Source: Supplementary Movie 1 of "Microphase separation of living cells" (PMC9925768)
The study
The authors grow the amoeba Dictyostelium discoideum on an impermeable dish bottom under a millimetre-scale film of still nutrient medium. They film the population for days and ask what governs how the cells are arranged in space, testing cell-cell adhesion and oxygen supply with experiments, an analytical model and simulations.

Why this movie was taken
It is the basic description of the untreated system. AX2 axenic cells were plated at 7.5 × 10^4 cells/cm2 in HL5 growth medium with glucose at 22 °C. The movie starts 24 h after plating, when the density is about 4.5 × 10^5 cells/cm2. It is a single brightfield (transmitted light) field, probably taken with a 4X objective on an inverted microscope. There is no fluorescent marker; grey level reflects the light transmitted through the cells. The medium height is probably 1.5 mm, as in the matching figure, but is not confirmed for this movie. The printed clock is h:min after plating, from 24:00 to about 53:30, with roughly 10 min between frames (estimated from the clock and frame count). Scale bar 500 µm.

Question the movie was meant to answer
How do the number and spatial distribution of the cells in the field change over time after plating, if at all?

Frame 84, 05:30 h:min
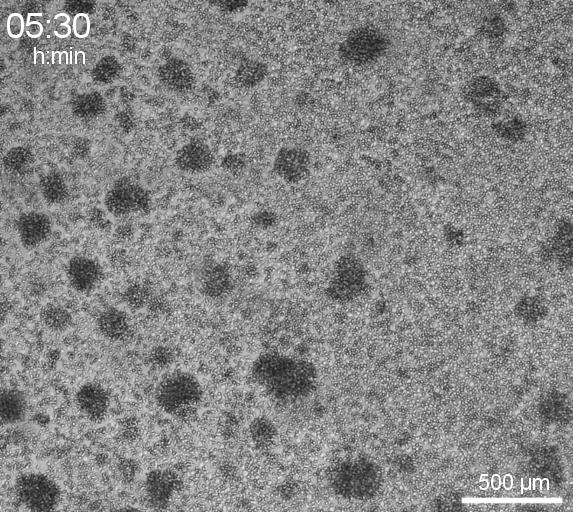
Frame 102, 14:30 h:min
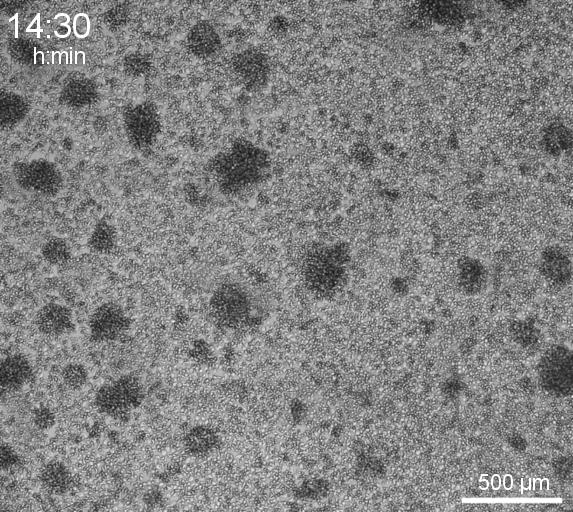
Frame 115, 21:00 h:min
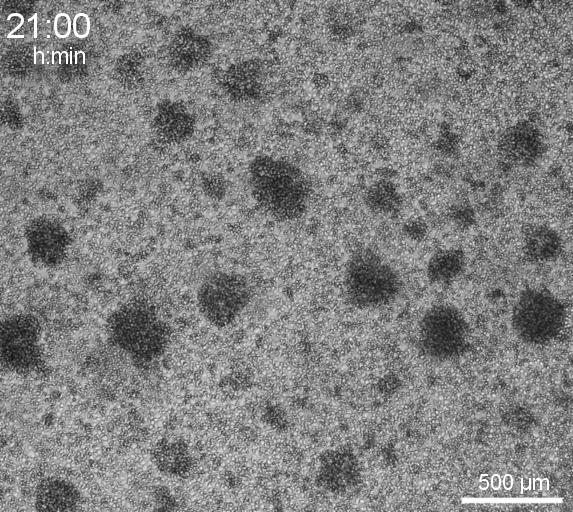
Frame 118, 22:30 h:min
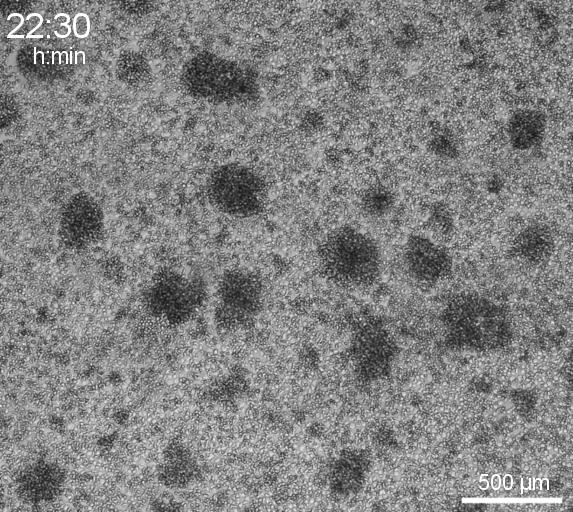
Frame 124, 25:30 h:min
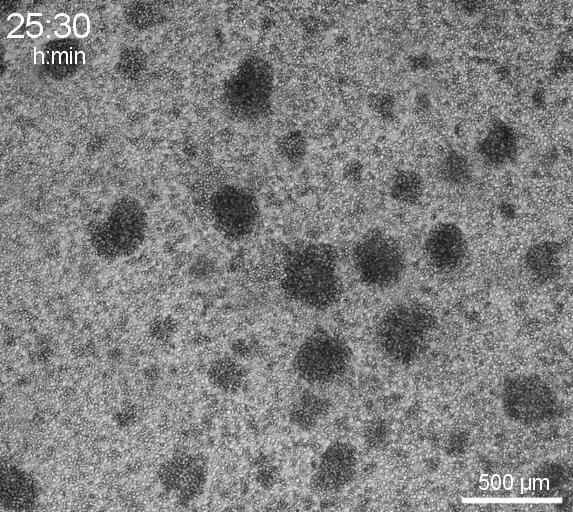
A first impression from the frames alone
Some mounds stay parked for 13-20 h while neighbours roam hundreds of µm. Seen in the sampled frames: a medium, fairly pale mound and a larger neighbour hold nearly the same positions (within roughly 100-150 µm) from 05:30 to about 20:00-21:00. Later, a dark mound stays put from about 25:00 to 44:30 and a pale mound beside it from about 27:30 to 45:30. Other mounds cover similar distances in under 1-2 h. The dark one seems to be released only when a mobile mound runs into it at 45:30. The notes mention barely moving mounds one at a time, but not that parking lasts so long or that it suggests two motility classes. Inference: a mound may need a broken symmetry (cells or oxygen uneven front to back) to move, and parked mounds may be symmetric; alternatively something on the dish pins them. Identity across 0.5-3 h gaps is assumed.

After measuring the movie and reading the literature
Cell mounds often linger for many hours
Four Dictyostelium cell clumps picked out by the first reader did stay within about 85-175 µm of one spot for 14-21 hours, but 31 of 51 long-tracked clumps in the same movie lingered similarly for 12 hours, and the tests neither establish nor rule out separate slow and fast kinds.

When Dictyostelium grows crowded under still medium, cells gather into dark mounds that move and merge. The first reader saw four mounds stay put for 13-20 h while others roamed, and suggested two motility classes, perhaps set by a broken symmetry.

The residence is real in 4 of 4. Each is one continuous object at 30-min steps, staying within 112, 173, 162 and 85 µm of its median position for 17, 20, 21 and 14.5 h. Each stay ends with contact or merger. But 31 of 51 large mounds tracked beyond 12 h also had a 12-h spell within 150 µm, and the four rank at the 28th-47th percentile of 3-h mobility. The roamers are the tail: 17% of 2-h windows exceed 150 µm.

Whether there are two kinds is unsettled. One component fits better in 6 of 9 track selections, but two fit better in the other 3, in 106 fusion-free pieces, and in Movie 4 after local drift is removed (506 tracks). Movie 4's distribution has one peak with a slow tail, and the two movies do not give the same pair of components. A mound's mobility in its first half only weakly predicts its second (rho 0.29, n = 51; 0.38 in Movie 4, n = 215). This argues against fixed classes, not against states lasting hours.

Chance alone, with identical walkers, is too simple: it predicts 5.5 [2-11] mounds within 100 µm, against 18. Resampling each mound's own steps in 4-6 h pieces gives 13.5-14.9, consistent with 18. I therefore favour a broad spread of mobility with memory of hours (about 55%).

The proposed cause is not supported. Motion is unrelated to eccentricity, internal skew or neighbours (1840 windows). Polarity, rotation and cell exchange cannot be seen here. Twenty fusions did not raise later mobility.

In Movie 4 most mounds share a drift while specks stay fixed. Two long-occupied sites lie over specks, so debris may hold some mounds; one near (1020,272) shows none, though three successive tracks cover it. In the main movie early marks do not predict lingering.

The paper says mounds move randomly and never settle; SI Fig. 2 plots long and very short trajectories without discussing the spread. The nearest other paper opened, on dhkD-null mounds, shows mobile and stationary mounds in development. What is new here is only residence times in fed mounds. Observation confirmed; interpretation not supported, with two states neither shown nor excluded.

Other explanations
1. Two motility states, reversible or fixed (about 20%). For and against: the mixed BIC results above; weak half-to-half correlation argues against fixed classes.

2. Broken symmetry as the cause (about 5%). Against: 2-h displacement is unrelated to eccentricity (-0.01), internal intensity skew (-0.01) or solidity (0.00), 1840 windows; skew does not point along motion (mean cosine 0.03). In Movie 4, 3-h mobility correlates weakly with eccentricity (-0.27, rounder mounds faster), opposite to the idea. Brightfield is a poor proxy for cell or oxygen polarity, so the mechanism itself is untested.

3. Pinning by dish defects (about 15% for some mounds, 5% as the general cause). For: in Movie 4, 2 long-occupied sites, (184,303) and (218,850), coincide with fixed dark specks. Against, main movie: early marks do not predict occupancy (r = -0.04, null sd 0.04), sites A-D unusual in 0 of 4 (percentiles 32-75). Invisible defects remain possible.

4. Caging by neighbours (about 10%). Against: displacement unrelated to nearest-neighbour distance (-0.03) or direction (cosine 0.02). The oxygen field was not measured.

5. Successive different mounds: rejected for 4 of 4.

6. Collision sets a parked mound moving. Contact coincides with the end of the stay in 4 of 4, but 20 detected fusions show no change in 2-h displacement (74 vs 77 µm, p = 0.31).

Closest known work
PMC9925768 (source, opened): same system and mound motion; residence times and spread of mobility not discussed.

PMC3783435 (nearest other paper opened): dhkD-null mounds migrate randomly for 3-4 h, fuse in about half of collisions, then become stationary with cells circulating inside; wild-type developmental mounds are normally non-motile. Same: mobile versus stationary mounds, fusion. Differs: starved developing cells, a stage change. Left as new: residence times and mobility spread in fed, oxygen-limited mounds.

PMC7237209 (abstract only): persistent cell-to-cell speed variability in T cells. PMC5895587 (abstract only): heterogeneous lymphocyte motility. The other titles and abstracts in checks show no residence of fed Dictyostelium mounds.

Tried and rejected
- My first conclusion, a clear single continuum, was too strong: it rested on one selection, and the repeat gives mixed answers (one component in 6 of 9 choices; two for fusion-free pieces and Movie 4).
- Drift as the whole cause of Movie 4's two-component fit: removing local drift cuts the BIC gap (506 tracks) from about 142 to 13.5 but does not reverse it.
- Net-velocity peak at zero in Movie 4, frames 30-72: none (0 of 314 tracks below 5 µm/h).
- Shape, skew, neighbours as predictors in the main movie: nothing useful.
- Size and darkness: larger, darker mounds are more mobile (rho 0.51, 0.54 per track, n = 147; 0.17, 0.26 in 2-h windows without big area jumps); yet dark C stays, so this does not explain the four.
- Dish marks in the main movie: no association.
- Fusion as release: no general effect, 20 events.
- Simulation: excursions 0.18-0.88 diameters, time uncalibrated, not used.

